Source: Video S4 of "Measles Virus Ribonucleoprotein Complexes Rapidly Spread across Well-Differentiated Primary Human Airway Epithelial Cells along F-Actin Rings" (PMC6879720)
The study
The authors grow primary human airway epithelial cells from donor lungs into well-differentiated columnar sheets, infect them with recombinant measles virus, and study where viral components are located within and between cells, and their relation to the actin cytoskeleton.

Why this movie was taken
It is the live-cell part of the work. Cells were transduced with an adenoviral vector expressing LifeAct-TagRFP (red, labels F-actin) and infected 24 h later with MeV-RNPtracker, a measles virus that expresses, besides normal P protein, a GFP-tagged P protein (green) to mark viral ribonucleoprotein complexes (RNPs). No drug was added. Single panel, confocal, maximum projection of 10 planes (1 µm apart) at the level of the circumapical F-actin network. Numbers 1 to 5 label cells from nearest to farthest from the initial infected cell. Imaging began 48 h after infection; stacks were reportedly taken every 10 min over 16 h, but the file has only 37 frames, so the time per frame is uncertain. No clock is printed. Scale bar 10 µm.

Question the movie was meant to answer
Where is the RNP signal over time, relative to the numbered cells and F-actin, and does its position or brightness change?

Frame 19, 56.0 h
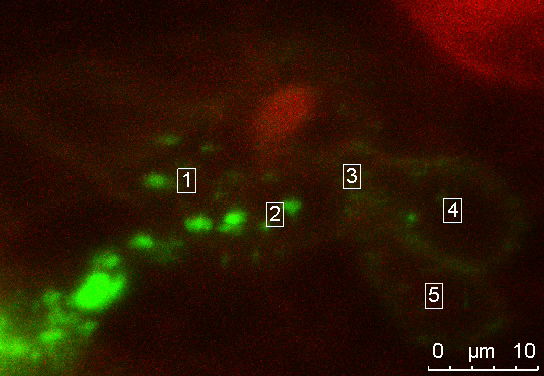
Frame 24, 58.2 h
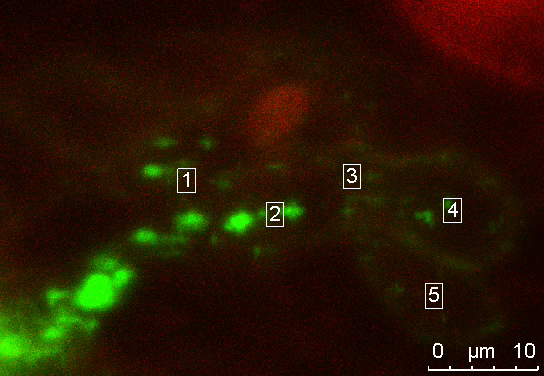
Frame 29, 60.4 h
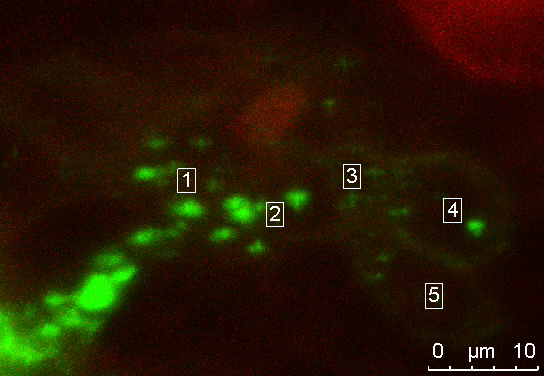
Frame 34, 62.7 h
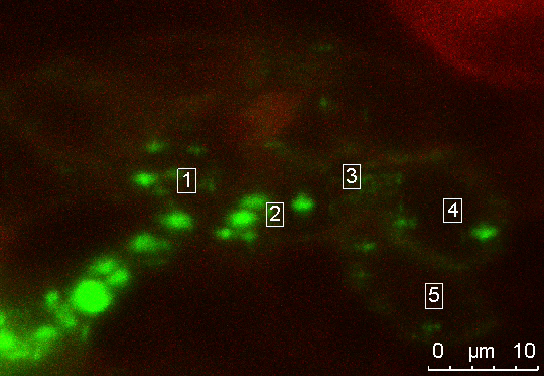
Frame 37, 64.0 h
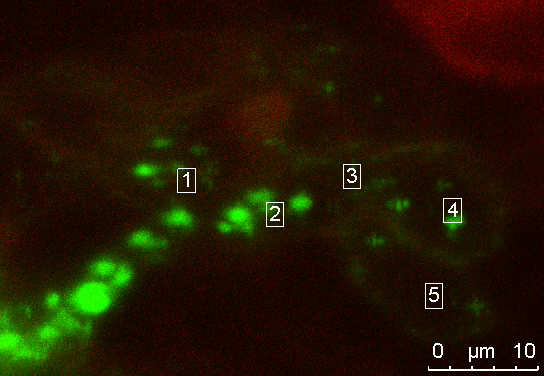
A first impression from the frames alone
A faint RNP focus in cell 5 makes a persistent, curved run that roughly follows the cell's outline. Seen: a dim focus is displaced in the same general direction in each displayed frame from 62.2 to 64.0 h, about 1.5-2 µm per step, on a path that bends along the distal edge of cell 5. Frame 36 is not in the sheets. Other foci keep reversing direction, and the main body stays put, so tissue drift is a poor explanation. Established: the same group describes RNPs moving along circumapical F-actin. Inference: this is the best candidate here for an RNP followed along an outline, which the summary said was missing. The outline is very faint, and linking dim specks between frames is uncertain.

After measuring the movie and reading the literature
Faint viral speck shifts; actin link unproven
In the last five frames a faint measles-virus speck lies at positions that advance about 6 micrometres across one cell, but the paper already arrows this speck, joining the frames into one journey is uncertain, and nothing shows that it follows the cell's actin ring.

What counts against the finding comes first. The claim needs a secure link between frames, and an automatic linker did not recover the reported run in any of 13 settings. A stationary spot on the outline competes for the link, frames 34 and 36 show doublets, and two earlier specks cannot be joined. The linker also produced up to six other straight runs, so it gives no usable frequency. The claim also needs the path to hug the outline. It does not do so beyond chance in any of three scalings (P=0.18-0.20). By the reader's own criterion, outline-following is not supported, although five points give little power.

What is seen is simpler. One dim focus is present at advancing positions in all five frames, including frame 36, which the reader lacked. It is 11-25 robust SD above background; drift is half a pixel or less; net displacement is 5.7 um by the movie's bar or 6.4 um by the figure's scale. A confined random walk gives such a run in 1.2% of five-frame windows and 4.3% of eight-frame windows, but these values are too favourable after rescaling and ignore the choice of one focus among many. The outline itself is mainly a green ridge, because LifeAct is almost flat there.

The source paper already marks this focus. Fig. 7 panel 7 is frame 37 by eight landmarks with 1.1 px error, and its arrow points at this focus. The text calls the movement unidirectional along circumapical F-actin. Panel 8, apparently later than the file, shows a focus within about half a micrometre of the same place: stopped, returned or replaced. Near-side foci remain in frame 37, so successive arrows need not follow one particle.

Two cautions concern the file. Panels are about six frames apart, suggesting about 20 min per frame. Movie and figure differ by 1.32 in aspect, probably because the movie is stretched sideways.

This is one focus in one cell in one movie, and no second live movie is available. Other RNPtracker images are fixed. Work on RSV, using sub-second tracking, found a microtubule carrier; frames many minutes apart cannot name one here. A single motile focus remains the likeliest reading, at about 50%, with mis-linking and chance close behind. Its identity over time, its nature as an RNP and its carrier are untested.

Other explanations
1. Mis-linking: several specks appearing in, or passing through, the 10-plane projection (about 25%, raised). For: linker failure, competing stationary spot, doublets, unmatched specks at f30-31. Against: one dominant focus of similar brightness in each frame.

2. Chance stretch of one focus's undirected, confined movement (about 22%). For: 1.2-4.3% null before choosing among foci, and too favourable under rescaling; other foci reverse; same place in panel 8. Against: five frames with no reversal.

3. Drift or tissue motion (<2%): shifts 0.5 px or less.

4. Noise or codec artefact (<1%): 11-25 SD, and the focus is in the separately published panel.

Carrier (actin, microtubule or none): not separable here. Sideways spot shape (65% axis-aligned here, 34% in each of 2 fixed movies) is probably mostly due to image stretching and is not used as evidence of motion.

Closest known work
Nearest: PMC6879720 (opened; source), same movie and same frame-37 focus arrowed, described as unidirectional movement along F-actin. Left as new: only the frame-by-frame positions and the failed outline test.

PMC13729160 (opened in passages; same group): restates rapid RNP movement along circumapical rings, reaching new cells every 1-2 h; no single-focus track in the passages read.

PMC9262236 (opened in passages): RSV RNPs tracked at sub-second intervals; about 10% fast and directed, lost with nocodazole but fast movers remain with cytochalasin D. Different virus and cell lines.

PMC12428937 (opened in passages): Ebola and Marburg nucleocapsids pass between cells with actin involvement. Different viruses.

PMC5498545 (abstract only): rabies nucleocapsids move along microtubules.

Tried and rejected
Automatic linking of all foci to count how often such runs occur: failed its positive control (the reported run found in 0 of 13 settings) and its other runs varied from 0 to 6 with settings, so no frequency is claimed. Outline test in three scalings: not significant. LifeAct outline: no usable ridge at far cell 5. Drift correction: too small to matter. Extending the track to f30-31: gap at f32. Spot elongation as motion: probably image stretching. Fixed movies as a repeat: not possible.

